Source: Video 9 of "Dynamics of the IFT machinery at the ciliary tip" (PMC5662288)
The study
The authors use fluorescence microscopy of living Chlamydomonas reinhardtii, a green alga with two flagella, to follow intraflagellar transport (IFT) trains and their motors. Kinesin-II is the motor that carries trains from the flagellar base to the tip; dynein-1b carries them back to the base.

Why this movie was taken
It is a fluorescence recovery after photobleaching (FRAP) test of how kinesin-II moves within a full-length flagellum (about 12 µm). The cell is a fla3::KAP-GFP cell stuck to the glass; the grey signal is GFP on KAP, the non-motor subunit of kinesin-II. The middle part of one flagellum is bleached with a brief intense laser pulse (0.1 s in the caption, 0.2 s in the methods) while the cell is imaged by TIRF. Single panel: green arrow, cell body; blue arrows, the two flagellar tips; thin red lines, limits of the bleached area. Recorded at 10 frames per second, played in real time. Scale bar 3 µm.

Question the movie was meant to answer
Does KAP-GFP signal return to the bleached segment, and if so from which side or sides, and in what manner?

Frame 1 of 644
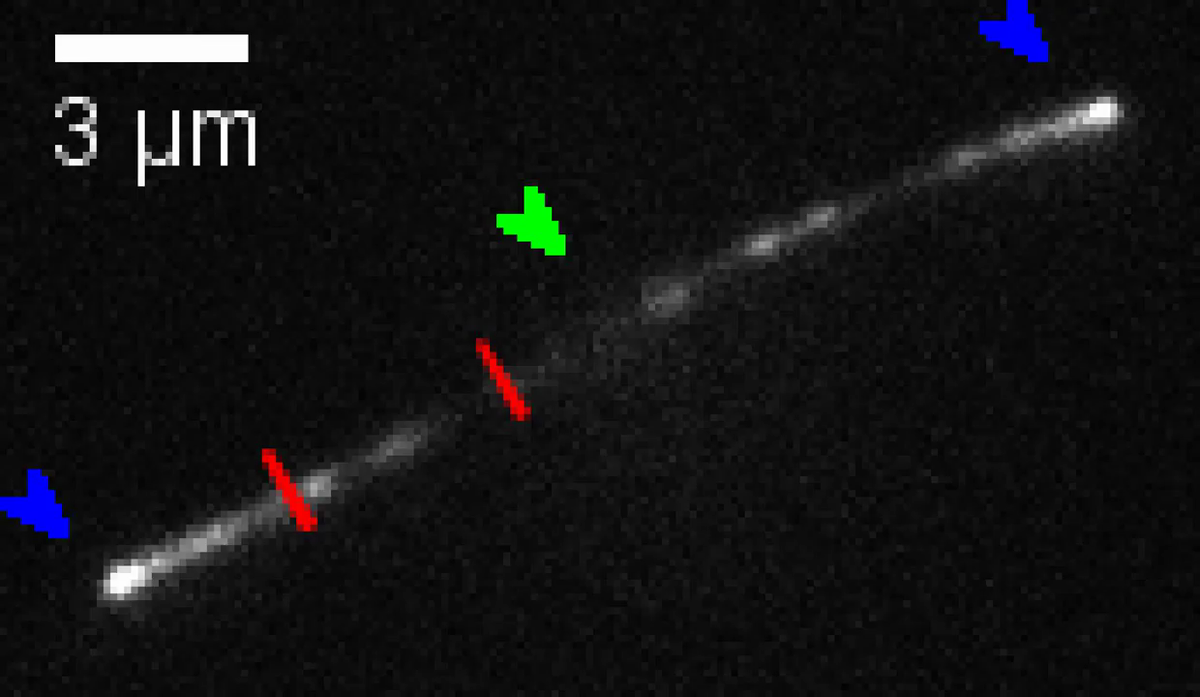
This Chlamydomonas cell holds two full-length flagella against the glass, and in each, kinesin-II hauls IFT trains along the axonemal microtubules from base to tip, carrying building material and inactive dynein-1b. At the tip the trains are remodelled, and dynein-1b drives them back. How kinesin-II itself returns is less obvious: it could ride home as cargo on dynein-driven trains, or let go and diffuse through the flagellar matrix. KAP-GFP reports the motor in either state, train-bound or free. Bleaching mid-flagellum separates these: anterograde trains should enter the dark segment from the base as discrete moving spots, retrograde trains as spots from the tip, whereas free motors should seep in as a smooth haze.

The system appears to be in its unbleached, working state, since the marked segment still holds KAP-GFP, including two patches that are probably trains, though one frame cannot give their direction. Both flagella carry similar patches along their length, and kinesin-II is most concentrated at both tips, with a more continuous signal through the distal shafts that thins toward the cell body. That slope would fit motors released at the tip and diffusing baseward, but crowded trains could also contribute. The base and cell body look dim probably because they lie above the shallow TIRF field.

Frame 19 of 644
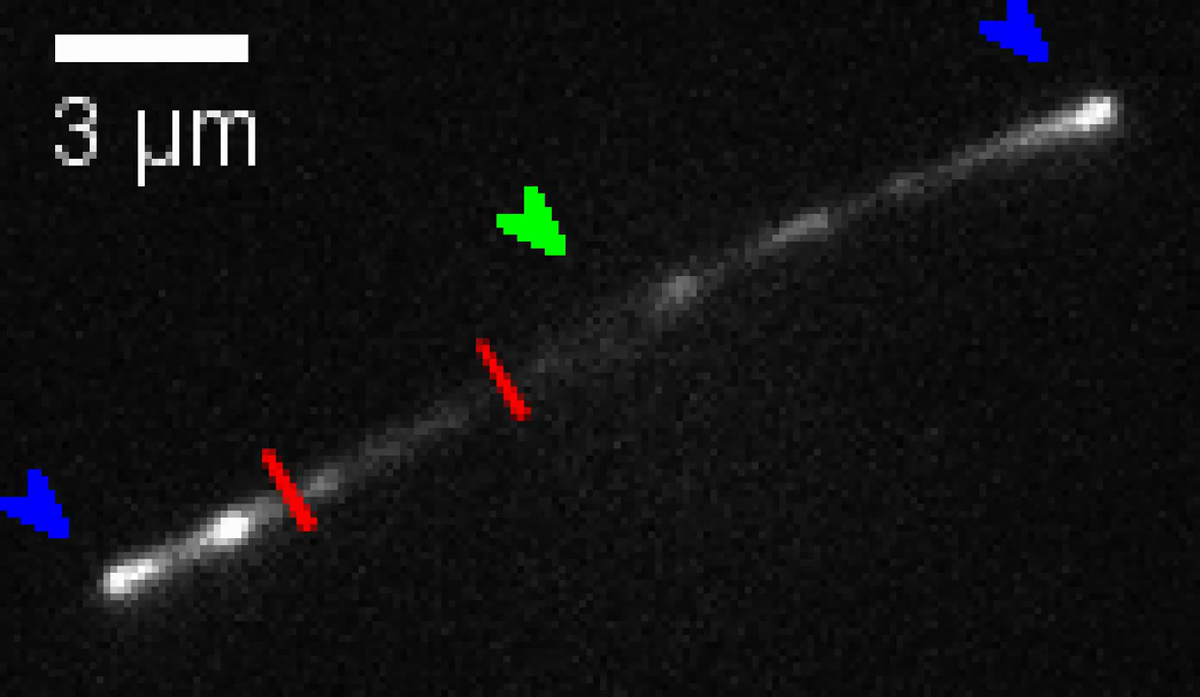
Kinesin-II is now clearly driving anterograde transport through the marked segment. The KAP-GFP patch that sat just inside its distal border crosses that border and advances steadily toward the tip by roughly 1.4 µm, while the fainter patch behind it follows to the same border. With one exposure every 0.1 s this is about 2.3 µm/s, close to the 2.2 µm/s reported for anterograde IFT in Chlamydomonas (PMC7652414). It supports the earlier guess that both were trains and gives their direction. The leading train brightens as it goes, perhaps because it comes closer to the glass or merges with other KAP-GFP; its motor number need not have changed.

The segment dims because its trains are leaving. A bleach would have darkened the whole stretch abruptly, but a faint continuous signal persists, so this is still the pre-bleach state. In the other flagellum one patch moves tipward by about 0.7 µm and a fainter one ahead of it goes farther, while the patch nearest the cell body hardly moves, perhaps a pool or paused train. No distinct baseward-moving KAP-GFP spot is evident, which fits motors returning by diffusion but cannot yet establish it.

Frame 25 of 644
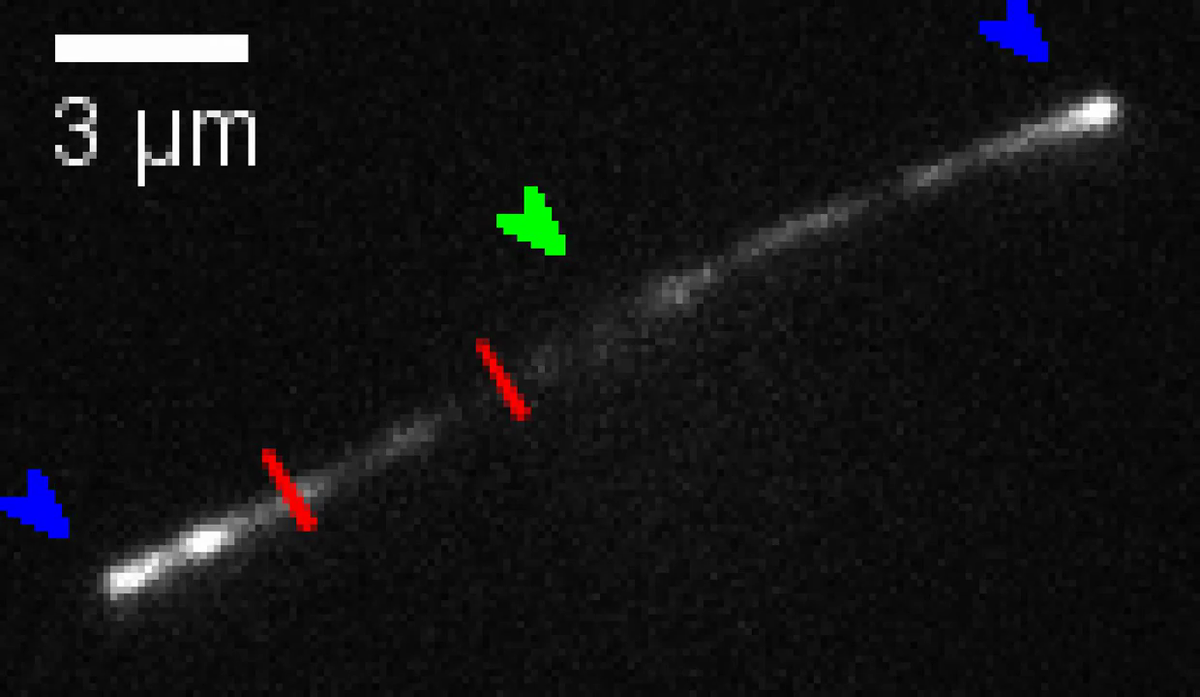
Kinesin-II keeps driving trains tipward in both flagella. The leading train beyond the marked segment gains about 0.4 µm toward the tip, the train behind it begins crossing the distal border, and a weaker, elongated KAP-GFP patch gathers in the proximal half of the segment and shifts the same way, probably a later train on its way through. In the other flagellum, a distal patch also advances by about 0.4 µm. Only 0.2 s separates this frame from the last, so these steps again mean about 2 µm/s, the same in both flagella.

The patch nearest the cell body in the unmarked flagellum stays put again, which favours a pool or trains entering the TIRF field there over a single moving train. The segment remains unbleached. Tip accumulations persist without a distinct KAP-GFP spot leaving baseward, so motor return, if under way, is still hidden in the continuous signal.

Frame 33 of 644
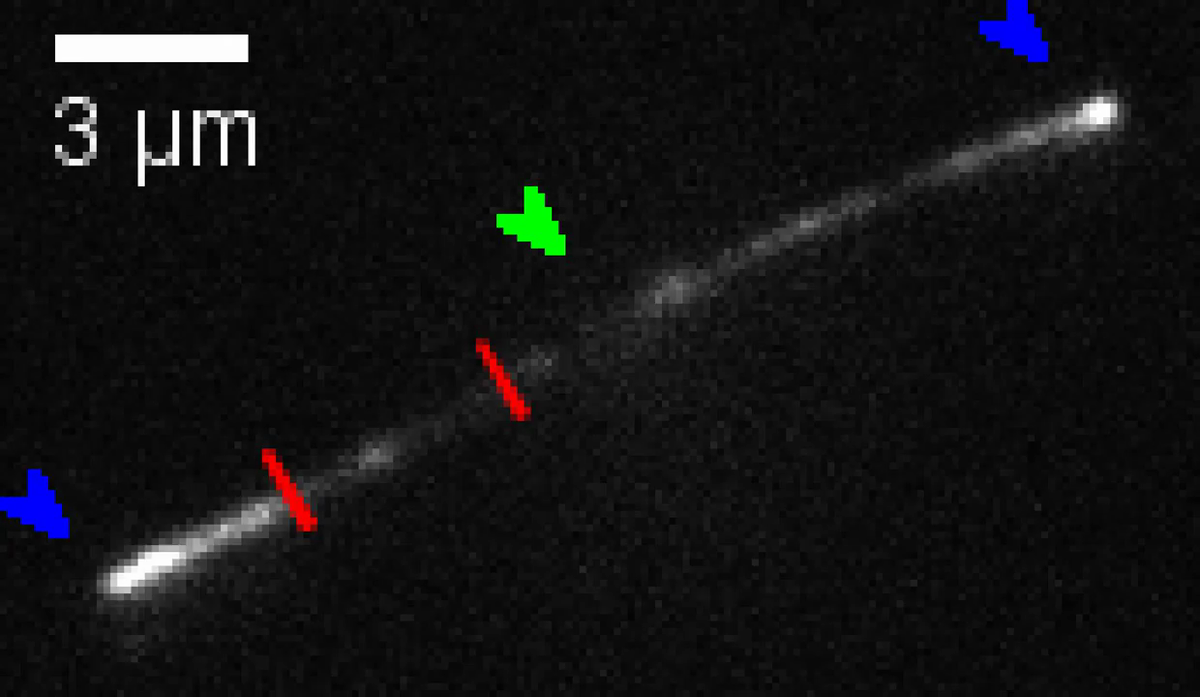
Kinesin-II is delivering its leading train to the tip. The bright KAP-GFP train beyond the marked segment advances about 0.7 µm and runs into the tip pool, leaving one elongated accumulation. Arriving trains therefore feed that pool, though whether the motors have been released from this train cannot yet be seen.

The train behind it clears the distal border, and the weak patch in the proximal half of the segment moves about 0.7 µm tipward while becoming more compact, confirming it as a third train. A distal train in the other flagellum covers a similar distance. Such matched steps fit one motor type working at nearly the same speed on every train, whatever its load of KAP-GFP.

The patch nearest the cell body in the unmarked flagellum again stays put. The marked segment is still unbleached, with a faint continuous signal around the passing train, and no clear KAP-GFP spot heads back from either tip.

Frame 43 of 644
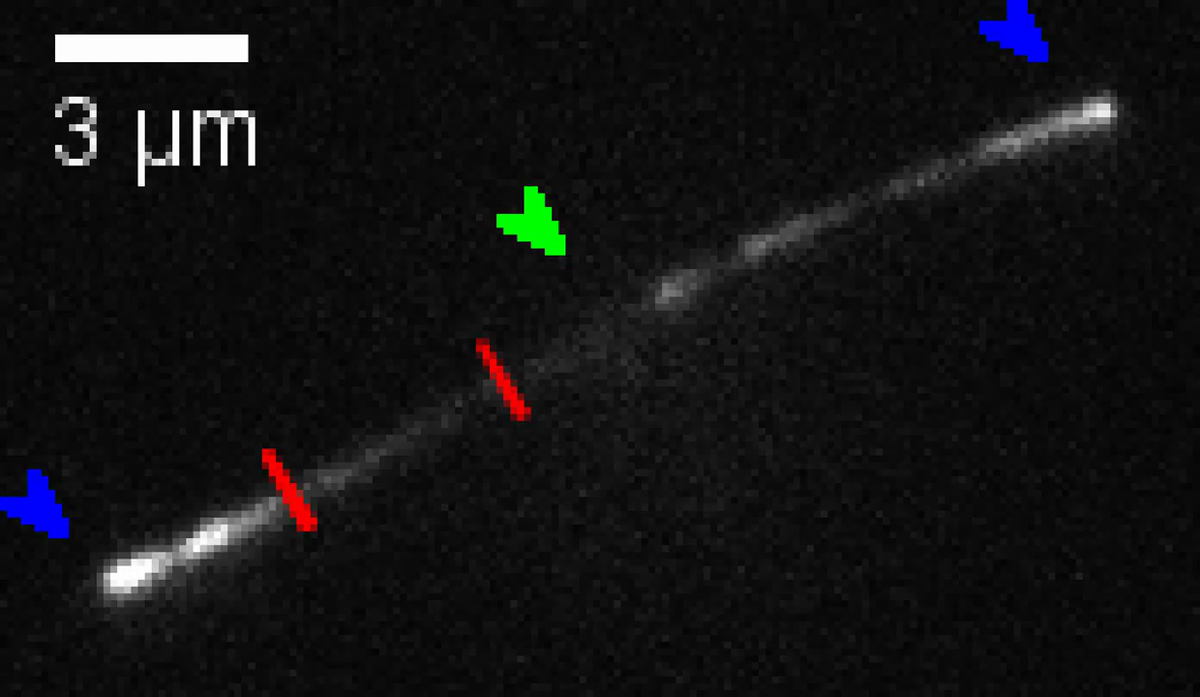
Kinesin-II keeps feeding the marked flagellum's tip with evenly moving trains, while the previous delivery finishes merging there. The elongated KAP-GFP accumulation contracts into a compact pool at the tip. The second train advances roughly 1 µm from the distal border and now stands apart as the next to arrive. The third train covers about 0.8 µm toward that border, becoming fainter and more drawn out. Loss of some motors could explain this, but so could a slight lift away from the glass.

In the other flagellum, an elongated KAP-GFP stretch now lies just beyond the patch nearest the cell body, which still has not moved. This suggests trains setting off past a persistent pool, though their departure is not resolved. That flagellum's tip pool dims somewhat; motors may be leaving it, but no distinct spot travels baseward. The marked segment keeps its weak continuous KAP-GFP signal, so it remains unbleached, and the motors' return route is still unsettled.

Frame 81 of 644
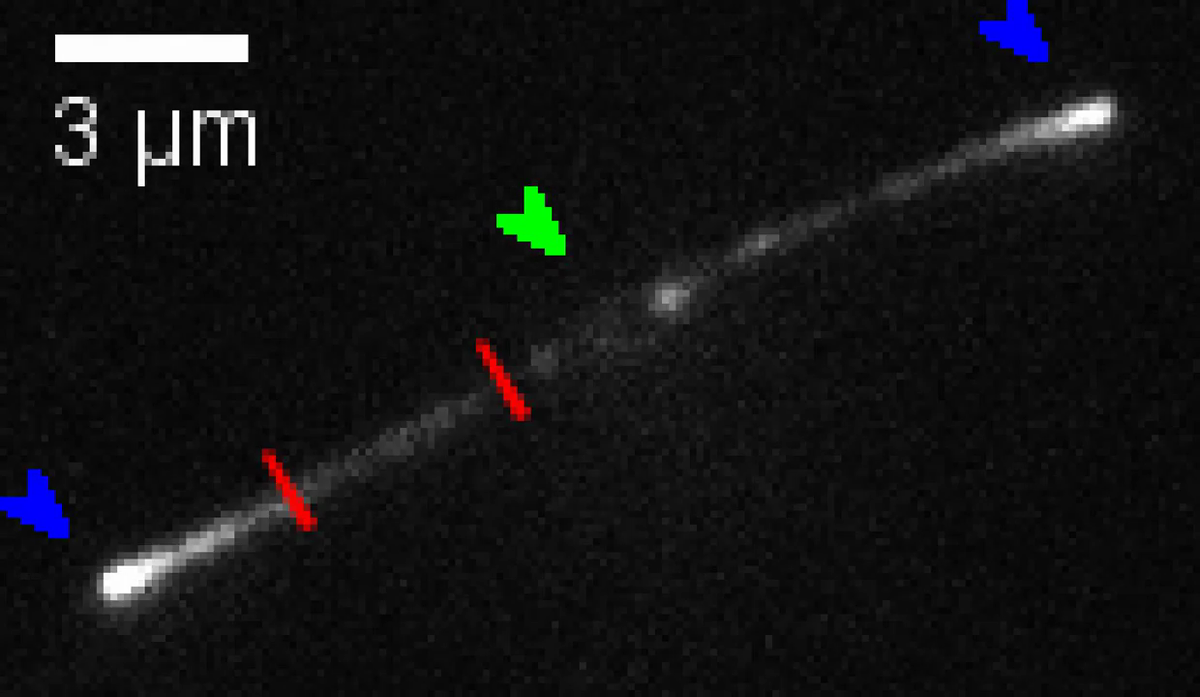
Kinesin-II keeps both tip pools supplied with successive trains, and in the marked flagellum the queue between segment and tip is emptied. The second train merges with the tip pool. The third crosses the distal border, stands briefly apart, then blends in too, leaving a shaft signal that slopes smoothly from tip toward base. Such a slope would fit motors released at the tip and diffusing back, but weak trains blurred together could produce it too. At least one fainter train crosses the segment behind them, and a small KAP-GFP spot now lies just outside its proximal border, probably about to enter.

In the other flagellum, the patch nearest the cell body spreads and dims, then becomes compact again at the same place, which suggests trains leaving a site that is refilled. That tip pool regains brightness, so its earlier dimming was probably turnover between deliveries. The segment remains unbleached, and no clear spot moves baseward.

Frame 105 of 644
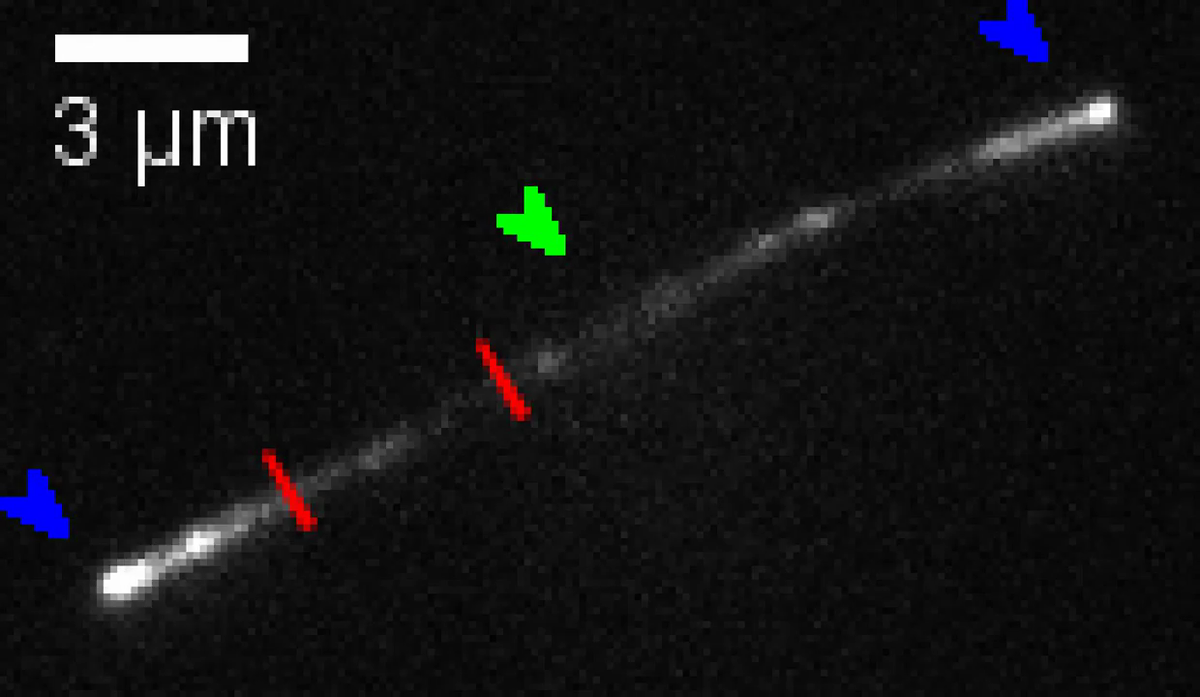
Kinesin-II starts another round of deliveries in both flagella. In the marked one, a train separates from the smooth shaft signal just past the distal border and advances about 1 µm toward the tip pool, confirming that part of the earlier slope was blurred trains rather than freely diffusing motors. A weaker train moves about 1.3 µm through the segment behind it. The KAP-GFP spot outside the proximal border fades and later reappears at the same place, so my guess that it was about to enter isn't confirmed; it may mark where successive trains come into the TIRF field.

In the other flagellum, the patch nearest the cell body spreads slightly tipward and disperses, so it is less permanent than I implied. Its motors may have left on trains, though lifting off the glass could also dim it. Farther out, one train gains about 1 µm and another joins the distal signal. The segment remains unbleached, with no distinct baseward spot.

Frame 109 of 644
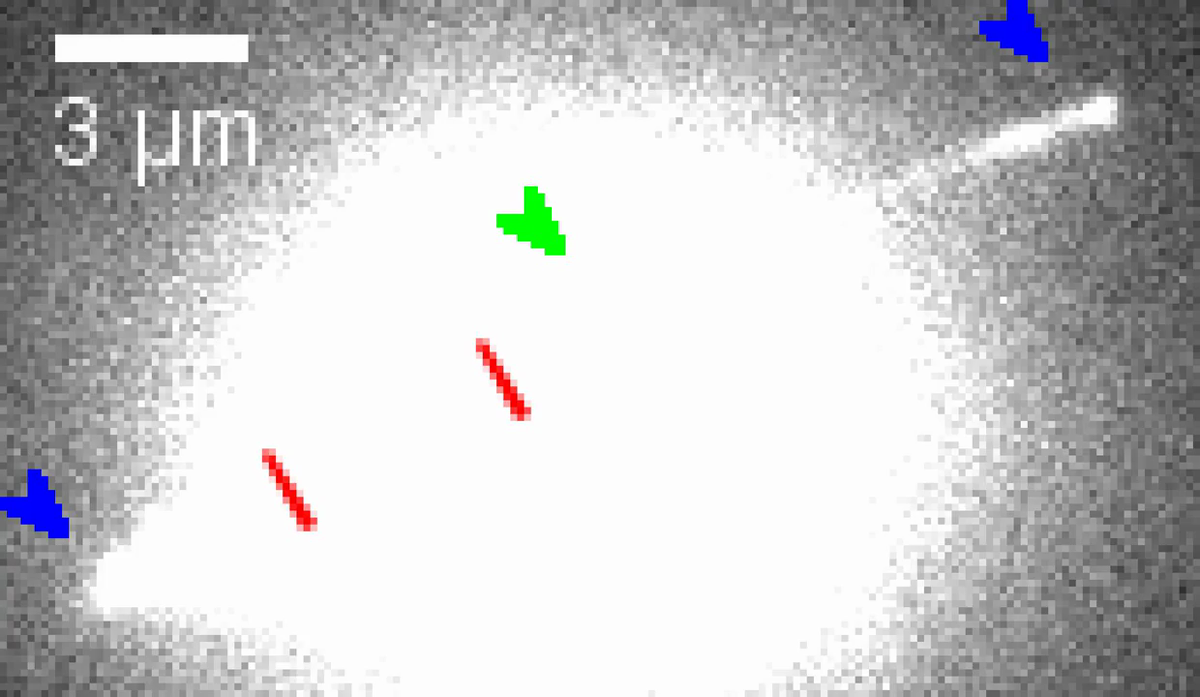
The bleaching pulse arrives now, so GFP on KAP in the marked segment is probably being destroyed while kinesin-II itself, presumably undamaged, keeps working. From here a dark train isn't necessarily an absent one. Light floods the cell body, the marked segment and most of both flagella, hiding any trains there; it is probably scattered laser light plus fluorescence from the cell body, not KAP-GFP gathering. Only the other flagellum's distal shaft and tip pool, and the outline of the marked tip, still stand out, both tips in their earlier positions, so the cell stays attached.

Kinesin-II is known to move at about 2 µm/s, so trains should shift only a few tenths of a micrometre during such a brief pulse. The glare spreads well beyond the segment and doesn't map the bleached dose, so how far KAP-GFP has been lost, including from trains near the base, must be judged once it clears.

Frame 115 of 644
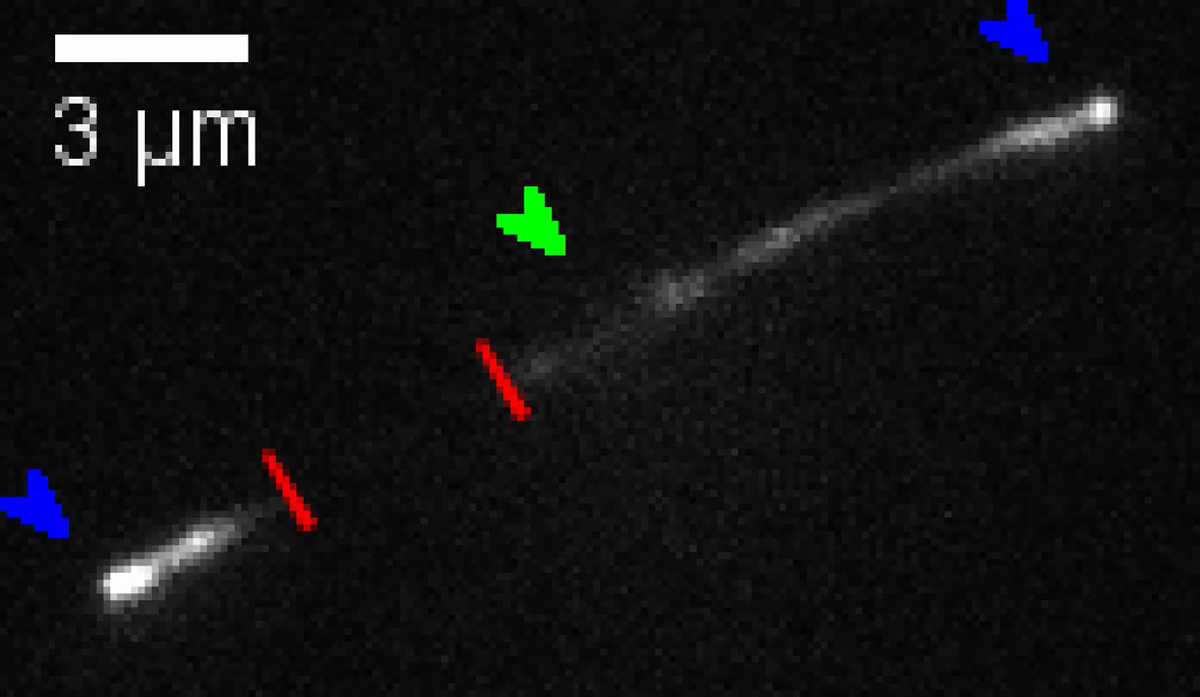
Kinesin-II in the marked segment has now lost its visible GFP. As the glare clears, the roughly 4 µm between the borders is almost as dark as the background, without even the faint continuous signal seen before. This is the starting point for recovery. The motors there are presumably still walking or diffusing unseen, so bleached trains will probably reach the tip first, adding kinesin-II without adding light.

Fluorescent KAP-GFP survives on both sides, so the bleach was far more confined than the glare. Distally, the tip pool and an elongated shaft patch remain bright, tapering toward the border; this taper could be the soft edge of the bleach or motors already spreading baseward. Proximally, a weak signal persists just outside the border, available to enter on trains. In the other flagellum, the patch nearest the cell body is again visible at its old site, supporting a place that trains repeatedly refill. No signal has clearly re-entered the segment yet.

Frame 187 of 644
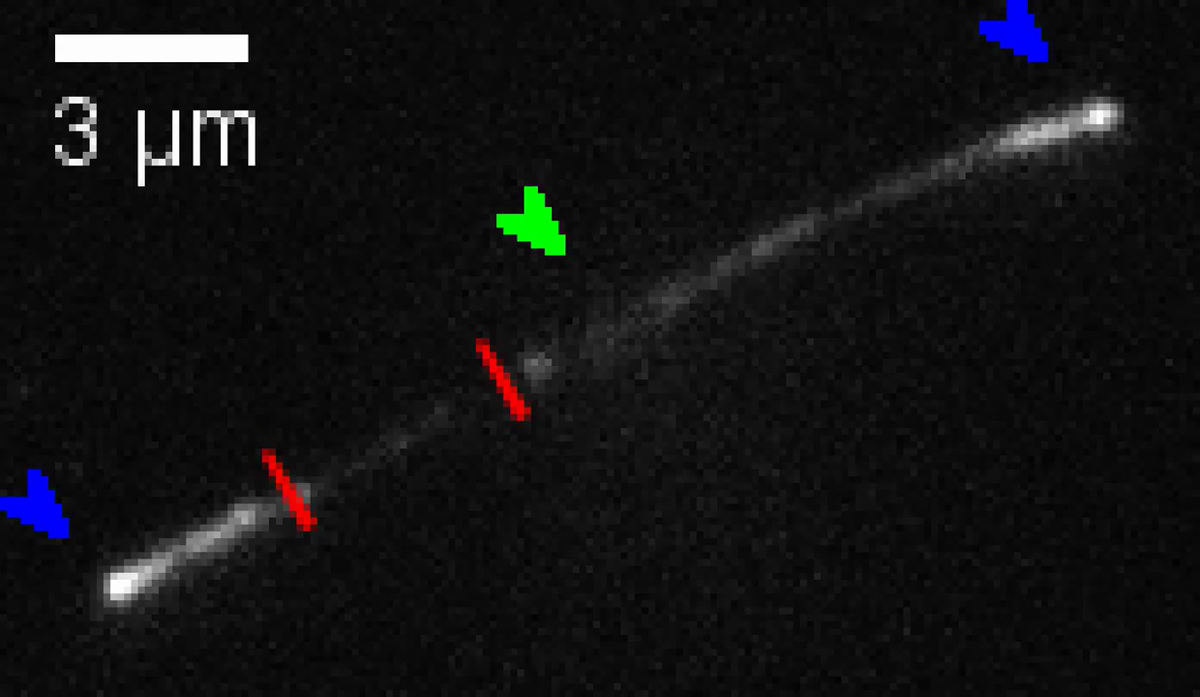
Kinesin-II now refills the bleached segment from the base, carried on discrete trains. Two faint KAP-GFP spots, spaced a little over a micrometre apart, move tipward through it in even steps at about 2.1 µm/s and reach the distal border one after the other, with a third following. Their pace matches the trains before the pulse, so the bleach has spared transport. A small spot also reappears just outside the proximal border, at the same site as before, probably where trains enter the TIRF field.

From the other side, a weak, smooth KAP-GFP haze spreads baseward. In the first second it appears in the half micrometre just inside the distal border and fades toward the middle of the segment, where the signal is still near background because the first labelled train hasn't arrived. The shaft just outside the border brightens too, while the tip pool shrinks. Anterograde transport alone would have cleared this stretch, so motors released at the tip are probably diffusing back, while bleached trains arrive there unseen. The haze is faint, and unresolved retrograde trains remain possible. By the end of this interval, 2.4 s after the pulse, the segment has regained about half its pre-bleach signal, mostly behind the trains. The unbleached flagellum continues its tipward traffic.

